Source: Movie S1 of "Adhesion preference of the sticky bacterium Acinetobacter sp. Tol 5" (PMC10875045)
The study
Tol 5 is a toluene-degrading bacterium known to attach to many materials and to clump with itself through a long surface protein, AtaA. The authors test how it and other bacteria interact with various materials, including ones designed to resist cell attachment.

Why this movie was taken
It compares Tol 5 cells in two square glass tubes (1 mm internal width, 50 mm long) in a flow chamber. Left panel: glass coated with MPC polymer, a hydrophilic zwitterionic coating. Right panel: bare glass. The suspension was sonicated to break up clumps, left in the tube for 10 min, then replaced with fresh buffer at 1 cm/min for 35 min, after which fluid velocity was raised stepwise. The view is the inner bottom surface under a digital light microscope; no fluorescent marker is described. White boxes give fluid velocity, from 1 cm/min in the first frame to 20 cm/min in the last; the added "20x" is probably playback speed (unsure). No clock or scale bar is visible in the frames supplied.

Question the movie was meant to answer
How do Tol 5 cells behave on each surface as the flow velocity changes?

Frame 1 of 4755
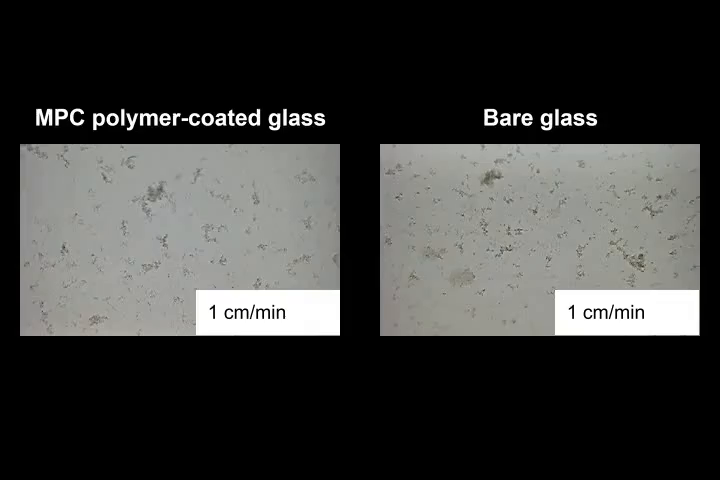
Tol 5 cells lie on the floor of both tubes, mostly gathered in small, open, branching clumps, with a few larger aggregates and specks that may be single cells or tiny groups. Contrast comes from the unstained cells themselves, so AtaA is not seen directly. In earlier work, this trimeric autotransporter adhesin forms long peritrichate fibres that bind many materials and also bind AtaA on neighbouring cells. The ragged clumps fit such cell-to-cell sticking, in which cells hold where they touch rather than packing tightly. Since sonication was meant to disperse the cells, they probably re-clumped while settling, or some clumps survived.

The two surfaces test the other bond, between cell and material. Bare glass offers AtaA a surface to grip, whereas the phosphorylcholine groups of MPC polymer hold water tightly and usually resist protein adsorption. Raising the flow increases drag on the cells and asks which contacts hold.

At 1 cm/min, shear at the wall should be only a few millipascals or less. Both floors carry plenty of cells, with somewhat more numerous small groups on bare glass, but presence is not attachment: gravity alone could bring clumps to the coated floor. One still frame cannot separate resting cells from anchored or slowly drifting ones.

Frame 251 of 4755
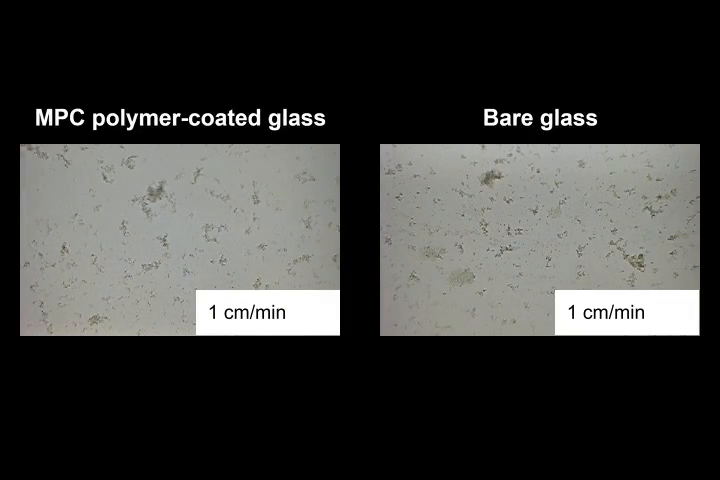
Tol 5 clumps hold their places on both floors at 1 cm/min, which narrows the earlier uncertainty: the resolvable clumps are not drifting steadily. The large branched aggregate on the MPC polymer and its smaller neighbours keep the same positions and outlines, as do the clumps and broad, flat patches on bare glass. No clump visibly breaks up, arrives or grows; the extra grain in the bare-glass patches after the first frame is video compression, not added cells.

A clump floating freely just above the floor should creep downstream even in this slow layer, so something is restraining these cells. On bare glass this is probably AtaA fibres gripping the surface. On the MPC polymer, the clumps' weight and friction, or weak contacts, could be enough. The 35 min rinse may also have already removed the loosest cells. This shear is therefore too gentle to separate firm adhesion from mere resting; cell-to-cell bonds withstand it on both surfaces.

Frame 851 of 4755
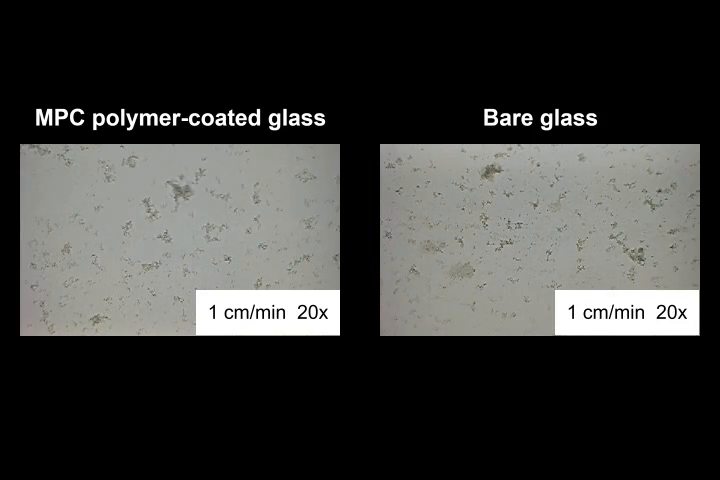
The largest Tol 5 aggregate on the MPC polymer breaks its hold and slides across the floor by about its own width, although flow is still only 1 cm/min. Its dense body pulls away from the branched cells that had seemed to be part of it, moves fastest as it parts from them, then slows as it nears a small clump ahead. The cells left behind slowly draw in their upstream arm. A few other clumps on this surface tilt or shift slightly; most stay put.

The body itself stays together as it moves, so most of its cell-to-cell bonds, presumably between AtaA fibres, outlast its contacts with the coating. The parting shows the reverse at one junction: either a few cell-to-cell bonds failed there, or two clumps were only overlapping. A large clump also catches more drag because it stands taller in the faster fluid, which may explain why it goes first. Its slowing suggests weak, intermittent contacts or friction rather than free drift.

The earlier stillness on the polymer therefore did not mean firm anchorage. The slide starts soon after the "20x" label appears; if that is playback speed, this longer real-time view reveals slow creep. On bare glass all clumps keep their places relative to one another, fitting stronger AtaA-surface contacts; the whole view there shifts slightly across the flow, which is not cell movement.

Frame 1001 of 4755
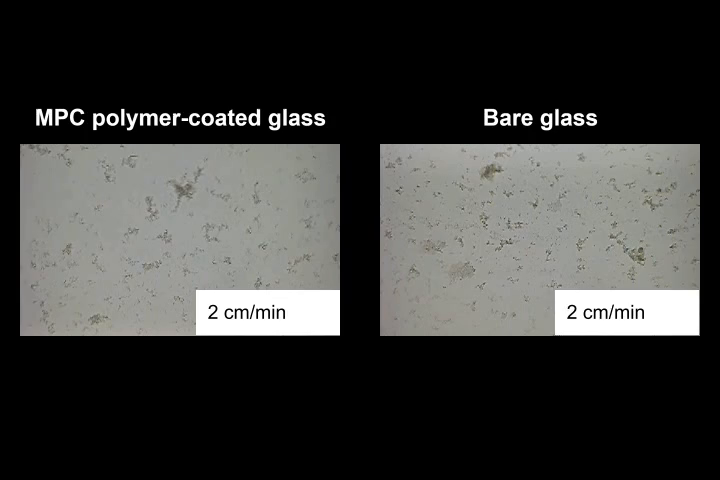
The largest Tol 5 aggregate on the MPC polymer has almost stalled, creeping only slightly toward the small clump ahead until the two appear to touch. It stays in one piece. Its contacts probably slip and catch again, with the clump ahead adding resistance. Touching AtaA fibres could join the two, but contact alone does not show that they have bonded.

A smaller clump farther upstream topples at the same time: it stood across the flow and now lies along it, a little downstream of where it was. Its cells keep together, so it probably turned over a foothold that held while the rest swung round. Even at 1 cm/min, then, drag can tip a modest clump on this coating, while most neighbours hold their places.

The flow has only just stepped up to 2 cm/min, roughly doubling wall shear to perhaps 3 millipascals. No clump on either surface has visibly left; on bare glass the clumps and flat patches keep their outlines, as expected if AtaA grips the glass. The "20x" label disappears here, supporting playback speed as its meaning. If so, the same creep would now look far slower, so brief stillness at 2 cm/min is weak evidence of attachment.

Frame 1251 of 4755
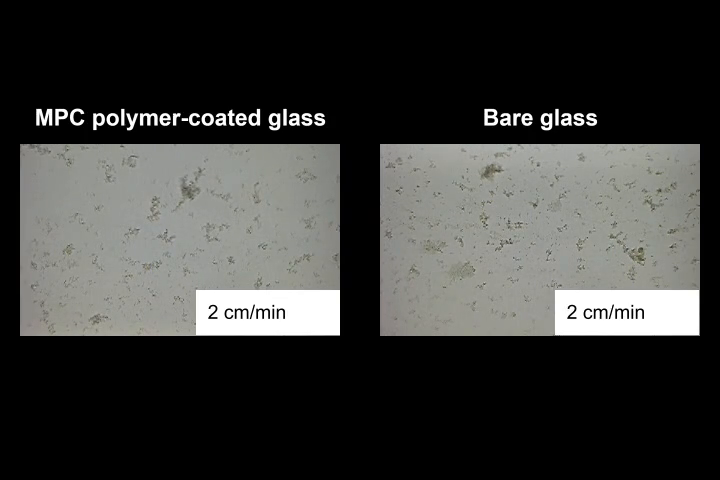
Tol 5 aggregates on the MPC polymer answer the step to 2 cm/min with one short burst of bending, then stop. Nothing moves for roughly the first hundred frames after the label changes; then, over about 80 frames, the largest aggregate's thick body shifts downstream while the tip of its trailing strand and the small clump ahead stay where they were. The strand swings to a shallower slant, the upstream arm folds in, and the body becomes more compact. The branched clump it had left behind swings downstream in the same burst, its lower end nearly fixed, and a small clump farther downstream shifts a little too.

Because separate clumps move and stop together, the stronger flow probably reached the cells at that moment, later than the label. Drag then seems to turn flexible, open networks around the few places where they are held, until those footholds balance it. So local contacts can resist about 2 cm/min even on this coating, at least briefly. Whether AtaA forms those contacts is unknown. The thin strand does not break, so its cell-to-cell bonds carry the load.

The remaining clumps on the polymer, and those on bare glass, keep their places, so doubling the flow has not yet caused visible detachment.

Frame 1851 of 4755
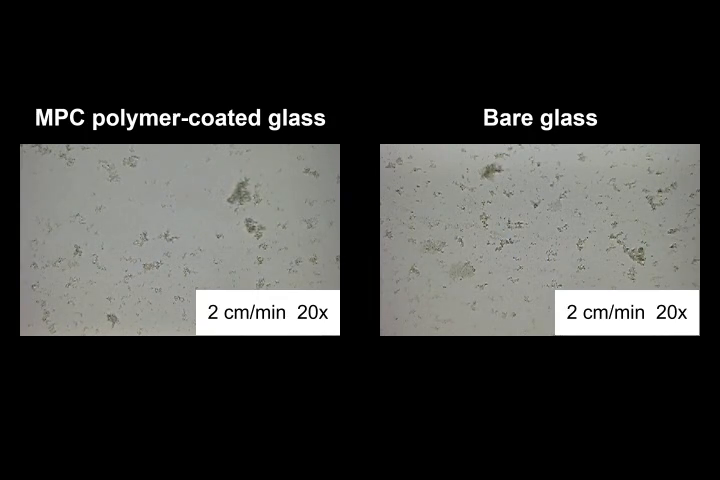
Tol 5 clumps on the MPC polymer now slide downstream and gather others, so the flow is building larger aggregates. The largest aggregate absorbs the clump ahead and creeps on, folding into a compact mass; the anchors that held it have given way. The branched clump just behind it also lets go, runs into another clump, and the merged body moves on together. It tightens and leaves a small tuft of cells behind. A strand farther downstream balls up at its leading end, which separates from the rest.

Contacts with the coating thus yield at about 2 cm/min, while most cell-to-cell bonds hold, probably AtaA to AtaA. Merged clumps travelling as one support real bonding rather than mere touching. The shed pieces show that some bonds fail, or that local anchors win. Many smaller groups stay put, perhaps because they catch less drag.

On bare glass no clump leaves its place, which fits firm adhesion through AtaA. One branched clump near the downstream end does fold its free upstream arm downstream while its base stays fixed. Raised cells held mainly by other cells can therefore bend even on glass, at a flow that already sets whole clumps sliding on the coating.

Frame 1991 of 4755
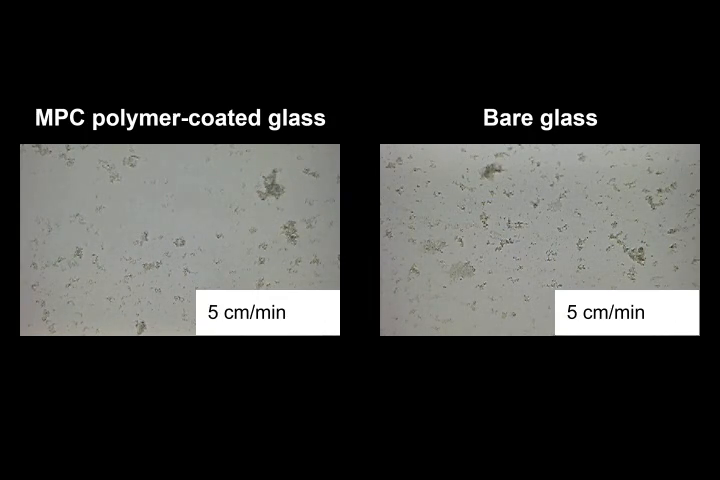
Tol 5 aggregates on the MPC polymer keep creeping downstream, and they now appear to roll as well as slide. The largest advances and then nearly stalls, while its outline changes from broad to compact to lobed. The merged clump beside it moves more steadily, and its long axis swings from one slant to the other. Shear pushes harder on the top of a clump than on its base, so weak contacts underneath would probably let it tumble; some of the earlier "folding" may have been rolling too.

This clump also takes up a small group of cells lying ahead of it and leaves a tuft behind, which stays put. AtaA-AtaA bonds probably form and fail as different faces touch the floor and neighbouring cells. A smaller aggregate near the bottom edge slides too.

On bare glass, clumps and flat patches hold their places and outlines. The flow has only just reached 5 cm/min, so these movements belong to 2 cm/min and the response to stronger drag is still to come.

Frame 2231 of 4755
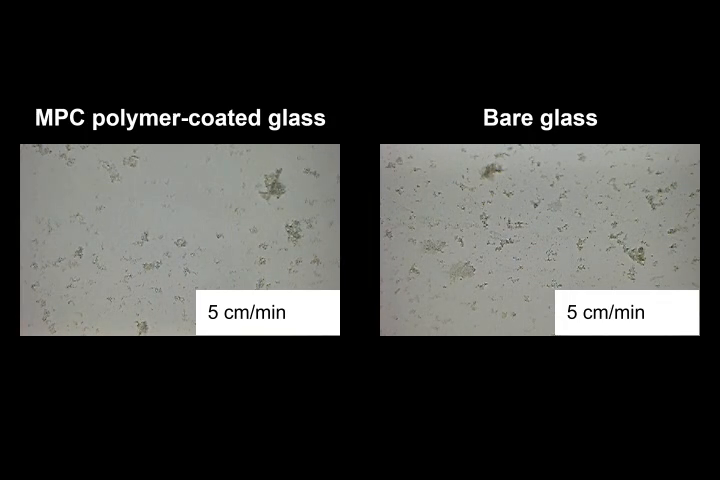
Tol 5 aggregates on the MPC polymer respond to 5 cm/min mainly by deforming, not by sweeping away, even though wall shear has risen about 2.5-fold from 2 cm/min. The largest aggregate's body stays almost in place while its upper arm leans downstream and its lower upstream lobe spreads into a wedge. The merged clump shifts slightly farther: its upstream side moves in more than its leading side advances, so it becomes more compact. After an initial stillness the change comes in one burst lasting about 50 frames, and both then settle, much as at 2 cm/min.

That lag probably means the faster flow reached the cells after the label changed. Drag then seems to bend or partly roll these flexible networks around contacts that still hold, until load is shared among more cells or more cells touch the floor. Both stay whole, so their cell-to-cell bonds, presumably AtaA-AtaA, bear the added drag.

Smaller groups on the polymer and clumps on bare glass stay put. The "20x" label is absent, so this may be only seconds of real time, too short to rule out slow creep.

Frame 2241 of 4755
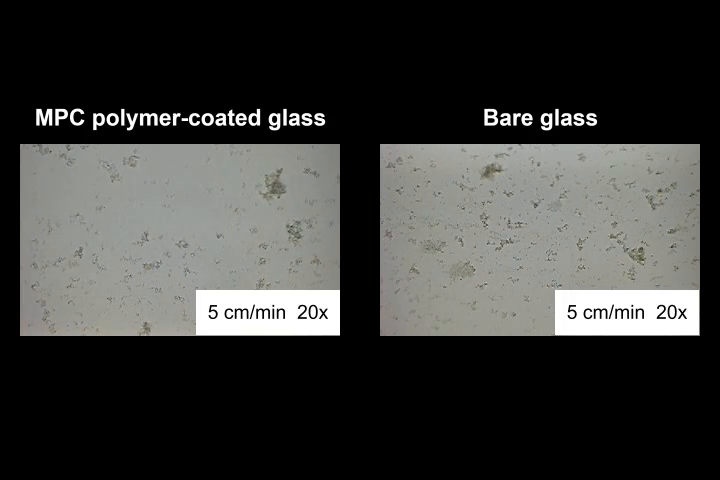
Some Tol 5 clumps on the MPC polymer start to slip again at 5 cm/min just as the "20x" label returns. A compact clump in mid-view and the aggregate at the tube-floor edge of the view each shift a little downstream, and the largest aggregate's upper arm and lower lobe lean slightly further; its body and the merged clump scarcely move. The small groups around them and the clumps and flat patches on bare glass stay put, and no clump visibly breaks up or leaves.

Nothing had moved in the frames just before the label came back, so the sudden motion is best read as slow creep made visible by faster playback, rather than contacts that all failed at one instant. The earlier settling on the coating was therefore probably not a true balance between drag and footholds: contacts with the polymer seem to keep failing and re-forming under constant shear, slowly in real time, while cell-to-cell bonds hold each clump together.

The stretch is too brief to say how far any clump will travel.

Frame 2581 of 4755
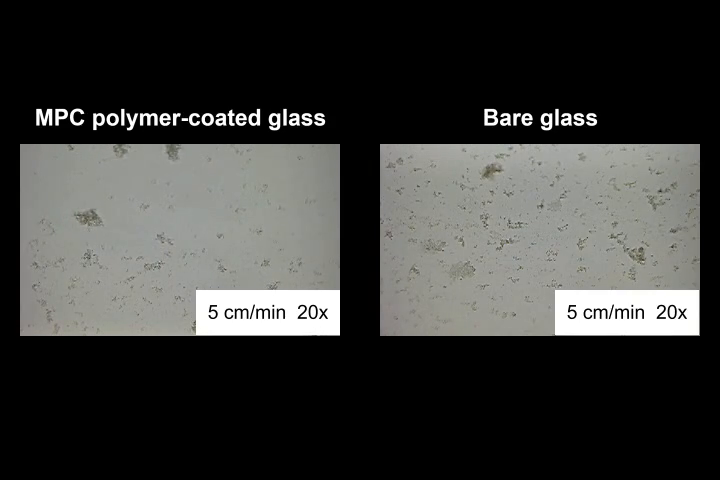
Tol 5 aggregates on the MPC polymer now lose the hold they kept at 5 cm/min, and flow carries them away. The largest turns as it advances, appears to take up the small groups ahead, and leaves view; the merged clump follows. A smaller aggregate then crosses the same area, absorbs a small clump in its path, becomes denser and leaves too. Others arrive from upstream, and one gathers in a branched clump that had hardly moved until now.

Rolling over weak contacts probably exposes fresh AtaA fibres to each cell group met, so moving aggregates act as collectors. Cell-to-cell bonds beat the grip on the coating, leaving cleared ground. Many of the smallest groups still stay, perhaps because they sit in the slowest fluid.

The earlier "near-settling" was thus only a pause seen over too short a real time. On bare glass all clumps stay on their spots, but one small dense clump tips over downstream, about half its own length, and then sits still in a new shape. It probably rolled onto fresh cells that gripped at once, presumably through AtaA. The same flow that empties ground on the coating can thus topple a clump on glass without freeing it.

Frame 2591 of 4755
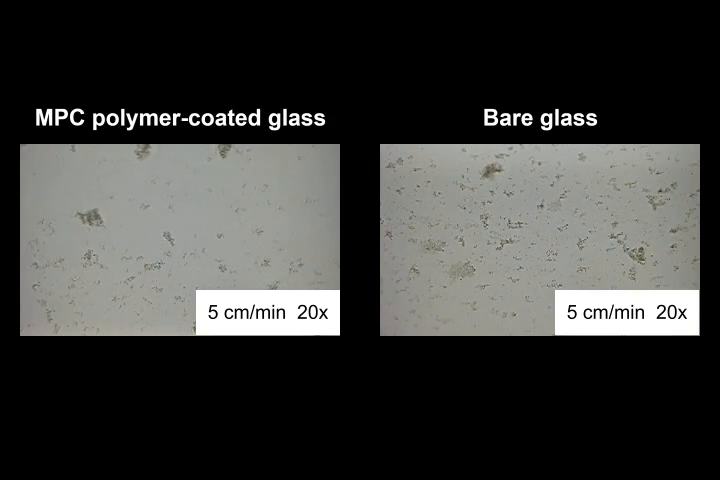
Tol 5 aggregates on the MPC polymer move in separate slips rather than together, as expected if each is held by its own few weak contacts. Of two large clumps at the edge of view, the downstream one lurches forward and then almost stops, while the other barely creeps at first, then moves farther before pausing. Since both meet the same 5 cm/min flow, this timing probably reflects individual contacts breaking and catching again, though rolling of uneven clumps could add to it. The large aggregate farther upstream only creeps.

A smaller branched clump shows where it is held: its upstream cells swing downstream while its leading tip stays nearly in place, narrowing it into a compact strand. That tip probably still grips the coating, with cell-to-cell bonds, presumably AtaA-AtaA, keeping the pivoting cells attached.

Scattered small groups remain in place, as do the clumps on bare glass, although this stretch is too brief to add much about glass adhesion.

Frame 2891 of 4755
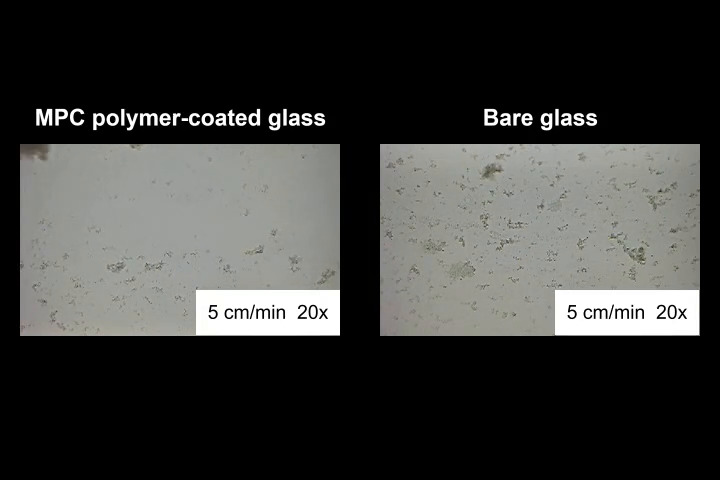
Tol 5 clumps on the MPC polymer keep losing their grip although flow stays at 5 cm/min, so attachment here depends on time as well as shear. The large aggregate makes a fast run, slows, then leaves view, changing outline on the way as if rolling. Four small groups that lay along its route are gone after it passes; one of them is touched by a dangling strand and then appears to be carried along, while a group just beside the route stays. This supports collection by AtaA-AtaA bonds, though pushing could add to it.

Middle-sized clumps that had mostly held now give way later and more slowly. The branched clump upstream first draws together, stretches into a tail, then rounds up and slides toward neighbouring cells, while several clumps farther downstream advance in short steps. Weak contacts probably fail one by one until too few remain to resist drag, and larger clumps reach that point sooner. Many tiny groups still stay put.

More aggregates enter from upstream, ending with a dark, blurred one that probably stands tall above the focal plane, perhaps enlarged by collecting cells along its path.

Clumps and flat patches on bare glass keep their places, which further supports firm adhesion there.

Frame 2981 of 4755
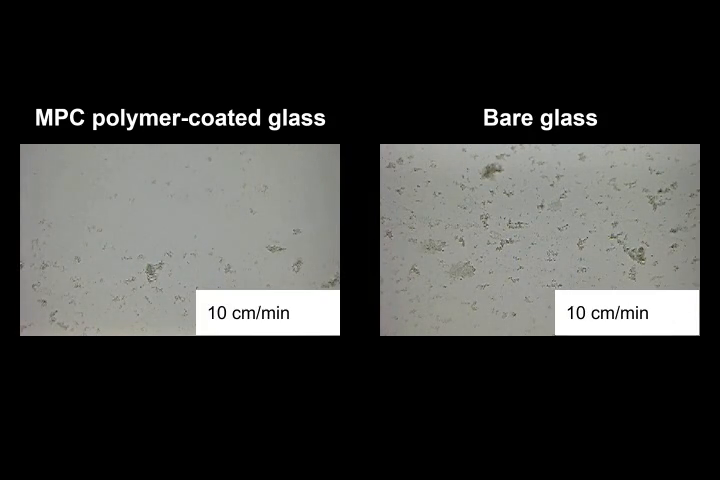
Tol 5 aggregates on the MPC polymer travel in two ways late in the 5 cm/min stretch. The large, out-of-focus aggregate crosses the view quickly and is gone, yet small groups along its path remain. It probably rides partly above the floor, so not every passing aggregate collects the cells beneath it. One tiny group appears in its wake and stays, perhaps shed by it.

Clumps on the floor move in slips. Upstream, a branched clump slides into its neighbour, and the merged body becomes compact and nearly stalls, consistent with bonding and new footholds. Farther downstream, an elongated clump bunches at its leading end, blurs as it lets go, then settles flat a short way ahead: probably a tumble, with its tail carried along by cell-to-cell bonds.

Clumps on bare glass hold their places. Flow has only just reached 10 cm/min, so apart from a small clump's jump around the step, these movements belong to 5 cm/min.

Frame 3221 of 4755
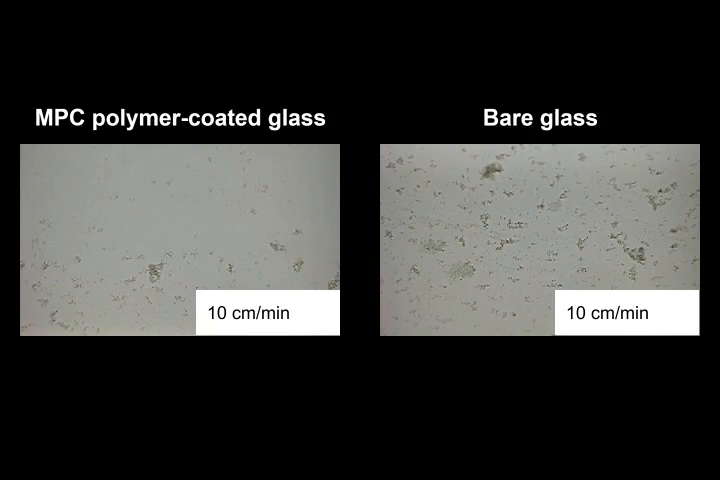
Tol 5 aggregates on the MPC polymer answer the step to 10 cm/min as they did the one to 5 cm/min: they deform around contacts that still hold. Wall shear doubles, to perhaps 15 millipascals. The large upstream aggregate narrows into a more upright wedge, and the elongated clump draws in its upstream end and tilts while its leading end barely moves. Both change mostly early, then nearly hold. The clump at the downstream edge keeps drawing in its upstream side and slips a little farther out of view.

Drag probably bends these open networks until their remaining footholds carry the load, with cell-to-cell bonds, presumably AtaA-AtaA, keeping them whole. That this response recurs suggests pliable clumps pinned at a few points.

Small groups on the polymer and all resolvable clumps on bare glass stay put. Without the "20x" label, this is probably only seconds of real time, so the polymer clumps may be pausing before slipping again, as they did at 5 cm/min.

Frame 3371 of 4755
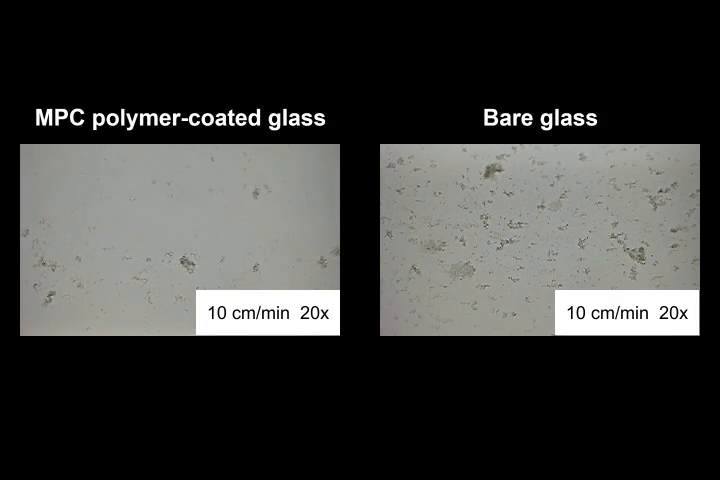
Tol 5 aggregates on the MPC polymer lose the brief hold they had after the step to 10 cm/min, so that hold was another pause. The largest clump creeps downstream with decreasing speed, compacting and changing outline. Clumps near the downstream edge slip outward, and new ones cross in uneven steps, as expected if weak contacts break and re-form.

A very large, dense aggregate also enters from upstream, lumbers along the floor and nearly stalls. Then a far larger, out-of-focus mass passes over the same place very quickly, and the stalled aggregate is gone with it, probably struck and carried off; whether the two bonded cannot be seen. Small groups that had withstood the flow itself are missing from the dense aggregate's path, probably swept up through AtaA-AtaA bonds or pushed aside. Groups that the huge mass covered farther upstream remain, so it probably rode partly above the floor. Clearing thus seems to need contact with the floor, and small groups resist drag better than collision.

Bare-glass clumps and flat patches keep their places through this time-lapse stretch, extending their firm adhesion to 10 cm/min. Only one small clump there gives a little, its downstream cells drawing away from an upstream cell cluster that stays.

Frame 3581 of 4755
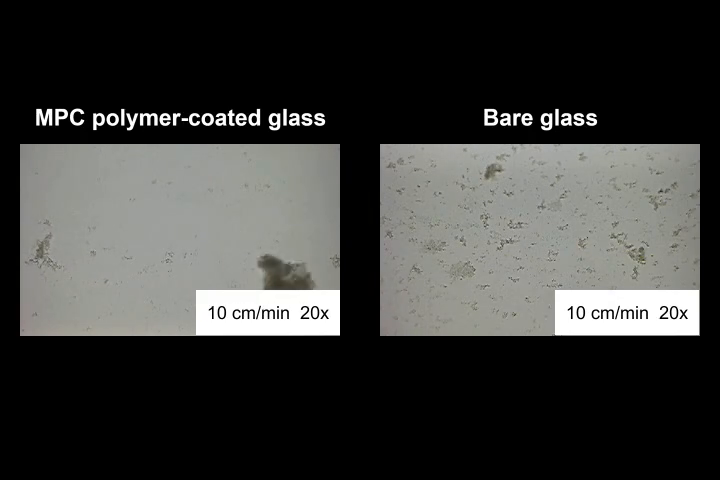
Tol 5 aggregates on the MPC polymer keep growing as they move at 10 cm/min, by collision rather than cell division. A rounded aggregate crosses quickly, then slows sharply on meeting a branched clump. The two become one body with a trailing tail, which lets go and leaves, while a few faint groups stay behind. The clump probably acted as a brief brake until cell-to-cell bonds, presumably AtaA-AtaA, outlasted its grip on the coating.

Another clump tumbles downstream, alternately standing across the flow and lying along it, and appears to take up a small group ahead. Such turning supports rolling over contacts that repeatedly form and break.

A huge, dense aggregate then arrives much faster than these creeping clumps. The tumbling clump and another upstream are missing along its route, and a smaller one ahead is being overrun, probably swept up or pushed away, while groups beside it persist. Near the upstream edge, an incoming clump joins a stationary one.

On bare glass no clump leaves, but several now yield in part: a small clump near the downstream end turns over where it sits, a branched one narrows, and a strand on the largest downstream aggregate swings a little. Their bases stay, presumably held by AtaA, so drag is reaching the raised cells first.

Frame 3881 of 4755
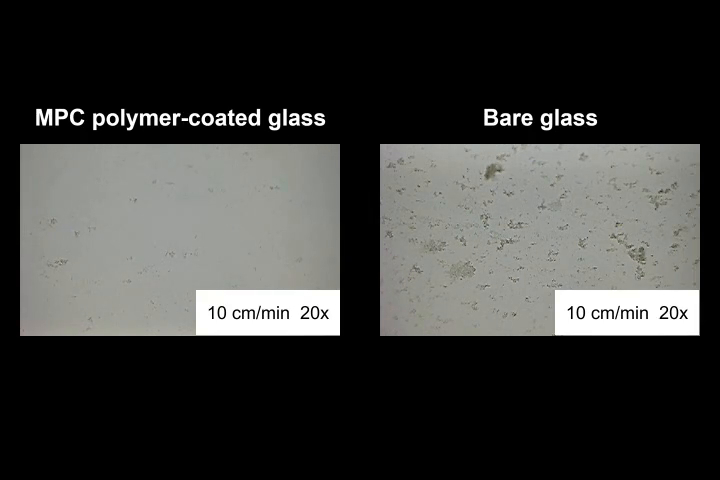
Tol 5 aggregates on the MPC polymer keep clearing the floor at 10 cm/min, and some small groups now slip too. The branched clump near the upstream edge creeps downstream, drawing its spreading arms into a compact body and leaving a tuft behind. Then another huge, dense aggregate meets it. The aggregate slows as it passes over the clump, far slower than the previous giant crossed the view, then pulls away with a strand of cells stretched out behind it and leaves. The clump goes with it, but a few cells remain near its former base, probably those whose grip on the coating outlasted their bonds to the clump, presumably AtaA-AtaA. The slowing and the strand suggest that the two really bonded.

Ahead of the clump, a small group slides into its neighbour, and the pair is largely lost after the aggregate passes. A few other small groups advance in slow steps without any collision, so small groups resist drag longer than large ones but are not immobile.

Little but sparse groups now remain on the coating. On bare glass the flat patches and nearly all clumps stay put, as expected if AtaA holds them firmly, although one branched clump swings downstream by part of its width around a fixed end and a small one beside the largest aggregate draws in.

